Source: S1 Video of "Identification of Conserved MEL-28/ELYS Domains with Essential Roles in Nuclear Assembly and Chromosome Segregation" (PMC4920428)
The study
The authors dissect the domains of MEL-28, a nuclear pore component, by following GFP-tagged full-length and altered versions in living C. elegans, with parallel work on ELYS in human cells.

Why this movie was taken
MEL-28 had mainly been studied in mitosis, and the authors wanted to examine it in the oocyte and during female meiosis. Oocytes are filmed by confocal microscopy inside anaesthetised young adult hermaphrodites. Green is GFP::MEL-28; magenta is mCherry::HIS-58, a histone H2B that marks chromosomes; overlap looks white. Single panel. The printed clock is in minutes relative to germinal vesicle breakdown (time 0), from -30 to 44 min. Two separate recordings are joined: -30 to 2 min is one, 4 to 44 min is another, so a jump between them is not biological. Playback is 360-720x. No scale bar is visible in the first and last frames. Unsure: whether magnification and display settings match between the two recordings.

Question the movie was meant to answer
Where is MEL-28 relative to the chromosomes before and after germinal vesicle breakdown, and does its distribution change over time?

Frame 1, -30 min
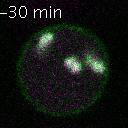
This is the nucleus, or germinal vesicle, of a *C. elegans* oocyte arrested late in meiotic prophase, with its envelope still closed. From other work, such oocytes wait at diakinesis with their homologues condensed into six bivalents, until sperm-derived signals and CDK-1 trigger maturation. The envelope then breaks down, and an acentrosomal spindle captures the bivalents and divides them twice. MEL-28 serves two sites: it is a component of nuclear pores, and it binds chromatin, where in mitosis it seeds new pores as nuclei re-form. The movie asks how it divides itself between those sites in meiosis, when pores must come apart and no nucleus is rebuilt between the two divisions.

Thirty minutes before breakdown, MEL-28 already occupies both. It forms a thin, continuous rim, as expected for pores across an intact envelope, and is more concentrated on three compact histone-marked bodies, probably bivalents, with the rest likely outside this optical section. Two lie near the envelope and one well inside, so chromosomal MEL-28 cannot simply be rim signal overlapping chromatin. The nucleoplasm holds little MEL-28 but a faint histone haze, perhaps unincorporated H2B, kept in by the closed envelope. Whether MEL-28 coats the bivalents or permeates them is not resolved here.

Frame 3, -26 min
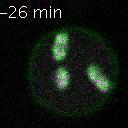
The oocyte is still holding its prophase arrangement, with MEL-28 on both a closed envelope and the chromosomes, so nothing here signals that breakdown has begun. The bodies now show more of their structure: two are elongated with a waist between two lobes, as expected for bivalents, whose homologues are held together by a crossover. This supports the earlier identification. MEL-28 follows both lobes and in places seems to extend slightly past the histone signal, hinting at enrichment toward the chromosome surface, though noise at this resolution leaves a coat unproven.

The bivalents have changed position and orientation relative to the envelope, and the whole nucleus has shifted. Bivalents may be turning within the nucleus, but nuclear rotation or a change in focal plane could do the same, so individual ones cannot be followed with certainty. MEL-28 looks stronger relative to histone on the bivalents, but focus or mCherry bleaching could explain that, so recruitment cannot be inferred yet.

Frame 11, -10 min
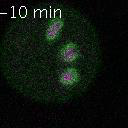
MEL-28 now surrounds the bivalents as a shell instead of overlapping their histone throughout, which turns the coat only hinted at earlier into a visible pattern. Histone cores begin to stand out by about -18 min and are clear by -12 to -10. Since -30 min MEL-28 over the cores has fallen by about half, more than histone has, while the surface signal has held, so MEL-28 is probably being lost or excluded from the chromosome interior. In other work, kinetochore proteins form cup-like coats on these bivalents in meiosis, so MEL-28 may be joining that surface, though no kinetochore marker is shown.

The envelope loses its MEL-28 rim: the peak falls steadily until it no longer exceeds the nucleoplasm at about -12 min, while nucleoplasmic MEL-28 rises by roughly a third. The nuclear edge stays just as sharp, so a tilted section does not explain this. MEL-28 is probably leaving pores while the envelope still holds its contents, since the histone haze also stops at the boundary. In *C. elegans* zygotes, MEL-28 likewise leaves pores early in prophase, before the permeability barrier fails (PMC10355831). Four bivalents appear together at -18 min, confirming that others lay out of section earlier; their changing positions cannot be read as directed movement.

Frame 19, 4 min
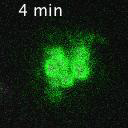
The envelope gives way in this interval, first by leaking and then by losing its boundary, while MEL-28 gathers on the chromosomes. The unincorporated histone haze, steady to -8 min, thins from -6 and is almost gone by -2, although histone on the bivalents falls much less. Bleaching cannot explain that difference, so free histone is probably escaping; such leakage marks the onset of breakdown in other *C. elegans* oocytes (PMC11042349). MEL-28 haze still fills a round nucleus at -2 min, so it is held back longer than histone.

MEL-28 brightens on the bivalents between -6 and -2 min, roughly doubling while their histone does not rise. Focus would lift both markers, so this points to recruitment, perhaps from the nucleoplasm. At 0 min both markers dim together, so that fading is probably focus. The boundary is now lost, leaving a soft MEL-28 cloud, and the bivalents, previously well apart, lie close together. Microtubules entering the former nucleus probably gather them for spindle assembly, though no tubulin is shown.

By 4 min, MEL-28 covers a tight chromosome cluster, with a fainter surrounding halo that could be early spindle or out-of-focus signal. This is the second recording, so its greater brightness and weak histone signal cannot be read as further change.

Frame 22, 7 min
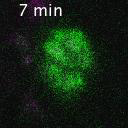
The oocyte is probably in prometaphase I, with a forming acentrosomal spindle arranging its bivalents, and MEL-28 now seems to occupy the space around the chromosomes as well as their surfaces. At 5 min the cluster resolves into about four separate MEL-28-coated bodies. By 6 min they lie within a rounded zone of weaker MEL-28, and faint histone cores are visible in some, so the shell persists without a nuclear envelope to confine it.

At 7 min MEL-28 is dimmer and more even, and individual bivalents are hard to outline. MEL-28 may be spreading from chromatin into the spindle region, which would favour early spindle for the halo seen at 4 min. In other work, some kinetochore proteins also occupy both sites in *C. elegans* meiosis. Defocus as the oocyte moves could produce the same blur, so loss from chromosomes is not established. Weak histone-channel patches outside the cluster may be neighbouring nuclei or autofluorescence; they are not evidence of scattered bivalents.

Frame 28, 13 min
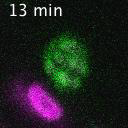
The oocyte has organised its chromosomes into what is probably the metaphase I array. About six histone cores stand out at 9 min, matching the expected six bivalents, and by 11 min five of them ring a sixth. That rosette is typical of *C. elegans* meiosis I viewed along the spindle axis, and it suggests the acentrosomal spindle is holding the bivalents side by side.

MEL-28 still encloses each core and also occupies the area between and just beyond them, so it probably sits on both the chromosome surface and the spindle. The shells' sharp return at 8 to 9 min shows the blur at 7 min was not lasting loss. At 10 min both markers dim and at 11 both recover, as expected from focus. From 11 to 13 min, however, MEL-28 keeps its average brightness while its zone shrinks by about 30% in area, and the bivalents lie closer together. The spindle is probably compacting before anaphase, although a changed section could contribute.

The small histone bodies outside look compact, so they are more likely sperm or other nuclei than autofluorescence. The large elongated nucleus beside the array at 13 min shows no clear MEL-28 and is probably somatic.

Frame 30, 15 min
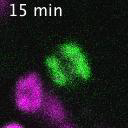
The oocyte still holds its bivalents in the metaphase I rosette at 14 min, with five MEL-28 bodies around a sixth, and the array has kept contracting: the ring is about a quarter narrower than at 11 min. The MEL-28 zone that extended between and beyond the bodies has largely gone. Earlier electron and live microscopy shows the poles of this spindle losing most of their microtubules before anaphase I (PMC5684144), so loss of spindle-associated MEL-28 would fit, though no tubulin is shown. The bodies are now mostly filled rather than hollow, as if the section crossed caps of MEL-28 instead of histone cores.

By 15 min the array appears from the side: MEL-28 forms two parallel bands, with faint histone signal between them. The simplest reading is that MEL-28 cups the poleward face of each half-bivalent and is sparse at the middle, as known for kinetochore proteins; earlier "shells" may therefore have been cups seen end-on. Early anaphase I could also give two bands, but the histone between them argues that separation has not clearly begun.

In other work, the spindle rotates before anaphase. Here, however, the neighbouring nuclei, probably somatic, also change, so movement of the worm or oocyte may account for the new view.

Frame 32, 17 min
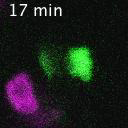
The oocyte has probably entered anaphase I, with homologues moving apart now that the cohesion holding each bivalent together has presumably been cut by separase. The two MEL-28 masses stay paired while the distance between their centres grows by roughly half from 15 to 17 min, and the histone signal that bridged them at 15 min is no longer clear. The 15 min view may therefore have been at the metaphase-anaphase transition. Part of the widening could come from the spindle tilting, since neighbouring nuclei also shift.

MEL-28 appears to travel with each separating set. The masses are broader and more filled than the bands at 15 min, which could mean it spreads over the chromosomes or simply that the section cuts them differently; histone is too weak to tell. Faint MEL-28 spans the gap at 16 min and has largely gone by 17, so none visibly builds up between the sets.

One mass is much dimmer at 17 min, most likely from leaving focus, as both were bright a minute earlier. Which set is bound for the polar body is not yet apparent.

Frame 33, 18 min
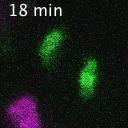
The homologue sets are moving further apart, which strengthens the case for anaphase I. The distance between the centres of the two MEL-28 masses grows by roughly half again in one minute. In other work, much of this separation in *C. elegans* oocytes comes from microtubules between the chromosomes pushing the sets outward, so a similar push is likely here. The pair's axis has also turned and the neighbouring nucleus has shifted, so spindle tilt or oocyte movement may exaggerate the distance.

MEL-28 remains on both sets, and the dim one has recovered, so its fading at 17 min was not lasting loss. Both masses are now narrow plates lying roughly across the separation axis, which makes the earlier broadening more likely a matter of section than of MEL-28 spreading. The gap between them holds almost no MEL-28, unlike proteins known to move to the central spindle at anaphase. Histone is too weak to show which chromosome face MEL-28 occupies, and polar body fate is still undetermined.

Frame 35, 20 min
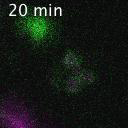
The oocyte is probably finishing anaphase I, and its two homologue sets now differ in MEL-28. Separation has slowed: the distance between their centres grows only about 15% in two minutes, after widening by half in the minute before 18 min. One set rounds into a compact, MEL-28-rich mass at 19 min, then dims and blurs. The other set loses its plate shape and by 20 min resolves into about three loose clumps, where faint histone is visible with little MEL-28.

In this looser set MEL-28 falls about threefold from 18 to 20 min while the histone signal does not fall. Defocus would dim both markers, so MEL-28 is probably leaving these chromosomes; the main alternative is that the section now crosses a MEL-poor chromosome face. The neighbouring nucleus also shifts and dims, which keeps that possibility open. The rounded set still carries far more MEL-28 relative to its histone.

If the difference is real, the sets may be taking different fates, one becoming the first polar body and the other preparing for meiosis II. No cell boundary is visible to say which.

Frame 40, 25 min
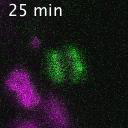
The oocyte has probably rebuilt a spindle around the homologue set it kept, and is now at or near metaphase II. From 20 to 24 min this set gathers from loose clumps into a rounder group, with weak MEL-28 around faint histone. By 25 min MEL-28 forms two bright parallel bands with little between them, and traces of histone lie along their inner sides. This repeats the 15 min arrangement and suggests that MEL-28 again cups the poleward faces, now of sister chromatids. Early anaphase II remains possible.

The compact, MEL-28-rich set leaves the field by about 24 min without forming a second spindle in view, so it is probably the first polar body, although no cell boundary confirms this.

MEL-28 on the retained set stays low relative to histone in all five frames from 20 to 24 min, including 21 min, when a neighbouring nucleus is sharp, then roughly doubles at 25 without a histone gain. A passing loss of focus does not explain this. Partial unloading after anaphase I and reloading for metaphase II is the likelier reading, although the switch to a side view also favours brighter bands. No closed MEL-28 rim appears between the divisions, as expected when no nucleus is rebuilt.

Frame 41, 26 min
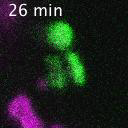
The oocyte still holds its chromosomes at metaphase II or very early anaphase II, and what is probably the first polar body has come back into view beside the spindle. Its round, MEL-28-rich mass reappears within a minute while the neighbouring nucleus also shifts, so movement through the section explains it better than new assembly. If it is the set lost from view by 24 min, it has kept its MEL-28. The protein fills it without a distinct rim, giving no sign of a re-formed envelope with pores.

The two MEL-28 bands are hardly further apart than at 25 min, so sister separation is not established. One is now bright and narrow, the other dim and broad, most likely from spindle tilt.

The mass lies beside the bands' ends, not beyond a pole. If it marks the cortex, the spindle lies roughly parallel to it, as known in *C. elegans* before the spindle rotates for anaphase.

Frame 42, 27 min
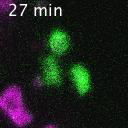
The oocyte has probably entered anaphase II, with sister chromatids moving apart. The distance between the centres of the two MEL-28 masses grows by roughly half in one minute, similar to the steps at anaphase I, and the gap between them is almost free of MEL-28. The masses move in different directions, so drift of the whole oocyte cannot explain the widening, although spindle tilt could exaggerate it.

The pair's axis also turns. Both sets were about equally far from the presumed first polar body at 26 min, but one is now clearly closer. This fits the spindle rotating toward the cortex, which would make the nearer set the likely second polar body; no membrane is visible to confirm it.

MEL-28 again stays with both sets. The nearer one remains dimmer and the other has broadened, while the polar body looks smaller and dimmer, most likely because the section has shifted. Histone is too weak to show which chromatid face MEL-28 covers.

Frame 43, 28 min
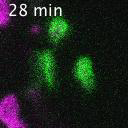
Sister chromatids continue to separate, consistent with anaphase II. The distance between the centres of the two MEL-28 masses grows by roughly another quarter in this minute, and the gap still holds almost no MEL-28. As in anaphase I, MEL-28 stays with the chromosomes and does not build up in the central spindle.

One set, the one nearer the presumed first polar body, now shows a narrow MEL-28 ridge with a diffuse zone on its outer, poleward side. This could be a tilted plate passing out of focus, or some MEL-28 on the spindle near the pole; no tubulin marker distinguishes these.

Both sets are now further from the polar body, and their axis has turned slightly more crosswise to it. This weakens my 27 min reading of spindle rotation and leaves the second polar body's identity open. The polar body keeps MEL-28, with faint histone at its edge facing the spindle, but no clear nuclear rim. Neighbouring nuclei also shift, so tissue movement probably contributes.

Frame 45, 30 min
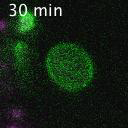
The oocyte has finished anaphase II, and the chromosome set it keeps is becoming the maternal pronucleus. The set farther from the first polar body swells from a compact mass into a smooth oval at 29 min and a nearly round nucleus at 30, roughly tripling its area in section. MEL-28 becomes less dense as it spreads through the interior and forms a rim, partial at 29 min and nearly continuous at 30, yet the total MEL-28 in the section rises by more than half. Spreading a fixed amount through a thicker nucleus would not do that, so more MEL-28 is probably arriving from the cytoplasm. This suggests that chromatin-bound MEL-28 has seeded pores in a new envelope, and import through them probably drives the swelling. Histone is barely visible inside, consistent with decondensing chromatin, though this channel was already weak.

The nearer set stays narrow, fades and forms no round nucleus, so it is probably the second polar body, settling the identity left open at 28 min. The first polar body remains compact, with MEL-28 overlapping histone. The gap between the sister sets hardly changes, so their centres now part mainly through pronuclear growth.

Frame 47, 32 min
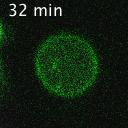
The maternal pronucleus keeps expanding and now looks like an interphase nucleus. Its diameter grows by roughly a third in two minutes and its outline becomes almost circular, as expected if a sealed envelope is being inflated by import through newly built pores while membrane is added. MEL-28 stands out increasingly in a continuous rim because the rim holds its brightness on a growing surface while the interior dims by about a fifth. Dilution alone would dim the interior more, since the volume roughly doubles, and total MEL-28 in the section rises by nearly half. New MEL-28 is therefore probably entering the nucleus and joining pores at the envelope. A couple of weak MEL-28 patches remain inside at 32 min and may mark denser chromatin, but histone is too faint to confirm it.

The pronucleus also separates from both polar bodies: the gap widens even as it grows toward them. It may be starting to move away from the cortex, though cytoplasmic flow or tissue movement could contribute. The presumed second polar body brightens at 31 min, so its fading at 30 was not lasting MEL-28 loss; it still forms no round nucleus in view.

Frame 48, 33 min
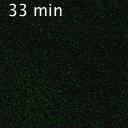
The maternal pronucleus has almost certainly moved out of the optical section rather than broken down, so this minute says nothing new about where MEL-28 sits. Its rim and interior signal vanish together within a minute, and the neighbouring MEL-28-bright body, probably a polar body, disappears too. Such a loss across separate structures points to movement of the embryo or worm, or to a change of focus.

Envelope breakdown is a poor explanation: the pronucleus was still expanding at 32 min, and earlier in this movie MEL-28 stayed on chromosomes when the germinal vesicle opened, whereas no MEL-28-marked chromosomes are left behind here. Abrupt degradation is equally unlikely at this speed. A very weak, diffuse MEL-28 haze persists to one side and could be the pronucleus or another nucleus far out of focus, but it is too close to noise to identify. Whether the pronucleus has begun migrating cannot be judged from this frame.

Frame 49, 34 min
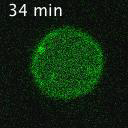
The maternal pronucleus is most likely back in the section with its envelope intact, which supports the view that its disappearance at 33 min was a shift of the specimen or focus, not breakdown. A large, almost circular nucleus returns within one minute, too fast for a new one to be built. Because tracking was interrupted, the paternal pronucleus remains possible. A neighbouring oocyte's germinal vesicle is less likely, since no MEL-28-coated bivalents are visible inside.

MEL-28 is strongest around the periphery, consistent with pores in a closed envelope, and fills the interior more weakly. The rim is broad and soft, so the section may be off the equator, and some interior signal may come from envelope above or below. One brighter MEL-28 patch on the rim could be clustered pores, peripheral chromatin or an adjoining structure. Histone is almost undetectable, as expected if chromatin is decondensed, though this channel is weak. No polar body is in view to show whether the pronucleus has migrated.

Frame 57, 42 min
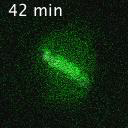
The embryo has brought its two pronuclei together and reached what is probably metaphase of its first mitosis. A second large MEL-28-bearing nucleus appears beside the first at 37 min, and the two overlap at 38. This supports reading the 34 min nucleus as a pronucleus and argues against a germinal vesicle, though which is maternal remains unsettled.

MEL-28 starts moving to chromosomes before the nuclei open. At 36 to 37 min, with a rim still visible, its interior patches coincide with faint histone, as expected for condensing chromosomes. The rims weaken by 38 and are gone by 39, when one diffuse MEL-28 zone, still two-lobed at 40, holds a brighter patch. In other zygotes MEL-28 leaves pores by pronuclear meeting and goes to kinetochores as chromosomes condense, while the envelope is still a barrier (PMC10355831), so rim loss here need not mark envelope breakdown. MEL-28 then concentrates into irregular masses at 41 min and a narrow, straight plate by 42, overlapping histone, as expected for chromosomes congressing on a bipolar spindle. Haze on both sides of the plate fades but persists, probably MEL-28 left in the former nuclear space, where the spindle forms.

MEL-28 thus moves again from envelope to chromosomes. In other work it marks mitotic kinetochores, which run along *C. elegans* holocentric chromosomes; paired poleward lines are not resolved here.

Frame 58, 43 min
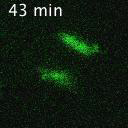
The embryo has entered anaphase of its first mitosis, which confirms the metaphase reading at 42 min. Within a minute the single MEL-28 plate becomes two roughly parallel bars, which part at right angles to the old plate and lie on either side of its former position, so movement of the whole embryo cannot explain the change. Separase has presumably cut the cohesin holding sister chromatids together. In other work, cortical forces pulling on the centrosomes supply much of the separation at this division.

MEL-28 travels with both sets, and the gap holds almost none, as in both meiotic anaphases. One end of the brighter set bends outward, perhaps because holocentric chromosomes are drawn around their pole. The haze beside the plate has largely gone; MEL-28 may be leaving the spindle region, though a focus change could contribute and probably explains the dimmer set. Neither set shows a closed rim, so envelope rebuilding is not yet evident.

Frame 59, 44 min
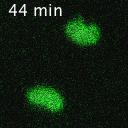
The embryo has moved into late anaphase or telophase of its first mitosis, and both daughter chromosome sets appear to be starting to form nuclei. The distance between their centres nearly doubles in this minute, mostly along the previous separation axis, so the spindle is probably still elongating under cortical pulling. Each MEL-28 bar becomes a thicker oval, about 1.7 times as wide; the set that was already bright at 43 min also shortens a little, so it gains only about half in area. This fits chromosomes drawing together and decondensing, although a tilted plate could also look broader.

MEL-28 is now similarly bright in both sets, so the dimmer one at 43 min had not lost it. The protein fills each oval without a distinct rim, much like the maternal pronucleus at 29 min, just before its rim closed. MEL-28 on chromatin is probably seeding new pores, but a sealed envelope is not shown. One set is notched on its outer side, perhaps where chromatin bends around the centrosome. Histone is too weak to confirm decondensation, and the gap between the sets still holds almost no MEL-28.

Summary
MEL-28 serves two sites, nuclear pores and chromosomes, and the cell shifts it between them as nuclei open and close. At -30 min the prophase-arrested oocyte has MEL-28 on its closed envelope and on its bivalents. By about -12 min the rim no longer exceeds the nucleoplasm and shells surround the histone cores, with the nucleus still closed. Free histone leaks out from about -6 min, MEL-28 roughly doubles on the bivalents by -2, and the boundary is lost at 0 min. In the second recording, MEL-28 covers the clustered bivalents and probably the spindle region, through a rosette that contracts from 11 to 14 min and paired bands at 15 min. It travels with both sets in anaphase I (about 16-20 min), is low on the retained set at 20-24 min, forms bright paired bands at 25 min and follows both sets in anaphase II (27-28 min). The retained set becomes a pronucleus with a MEL-28 rim by 30 min, swelling and gaining MEL-28 through 32 min. As two pronuclei meet, MEL-28 appears on condensing chromosomes (36-37 min), then leaves the rims, forms a mitotic plate (42 min) and goes with the separating daughter sets (43-44 min).

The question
The movie answers this partly, but its main point is clear: MEL-28 is on chromosomes both before and after breakdown, and its distribution changes. Before breakdown it is on the rim and bivalents (-30 min), then in shells around histone cores (-12 to -10 min). Afterwards it encloses bivalents (9-11 min), forms bands outside histone (15 and 25 min) and accompanies separating sets while the gaps stay nearly empty (18 and 28 min). It returns to a rim at 30-32 min. Cup-like poleward placement is likely but unproven, because histone is weak and there is no kinetochore or tubulin marker. Single sections and joined recordings prevent reliable comparison of amounts between them.

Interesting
1. MEL-28 leaves the rim and forms shells (-18 to -10 min) before the nucleus leaks, then loads further onto bivalents as it opens (-6 to -2 min). Mitotic pronuclei show the same order at 36-39 min. Pore MEL-28 may feed the chromosomes, or a nucleoplasmic pool may. I am fairly sure of the order, unsure of the source. Photoconverting rim MEL-28, with a kinetochore marker in full z-stacks, would test this.

2. MEL-28 is low relative to histone on the retained set from 20 to 24 min and strong at 25 min, with no rim between. It may be partly unloaded and reloaded between divisions while pore assembly stays blocked. Confidence is moderate: histone does not fall with MEL-28, so focus is not the cause, but the viewing angle changes. Z-stacks with membrane and pore markers, plus FRAP, would help.

3. Sister sets from anaphase II behave differently: one builds a swelling, rimmed nucleus by 30 min, while the probable second polar body keeps MEL-28 without forming a round nucleus in view. Chromosomal MEL-28 may therefore not be sufficient; cytoplasm, membrane or import may be limiting. Confidence is moderate. Import and membrane reporters, and blocking polar body extrusion, would test it.

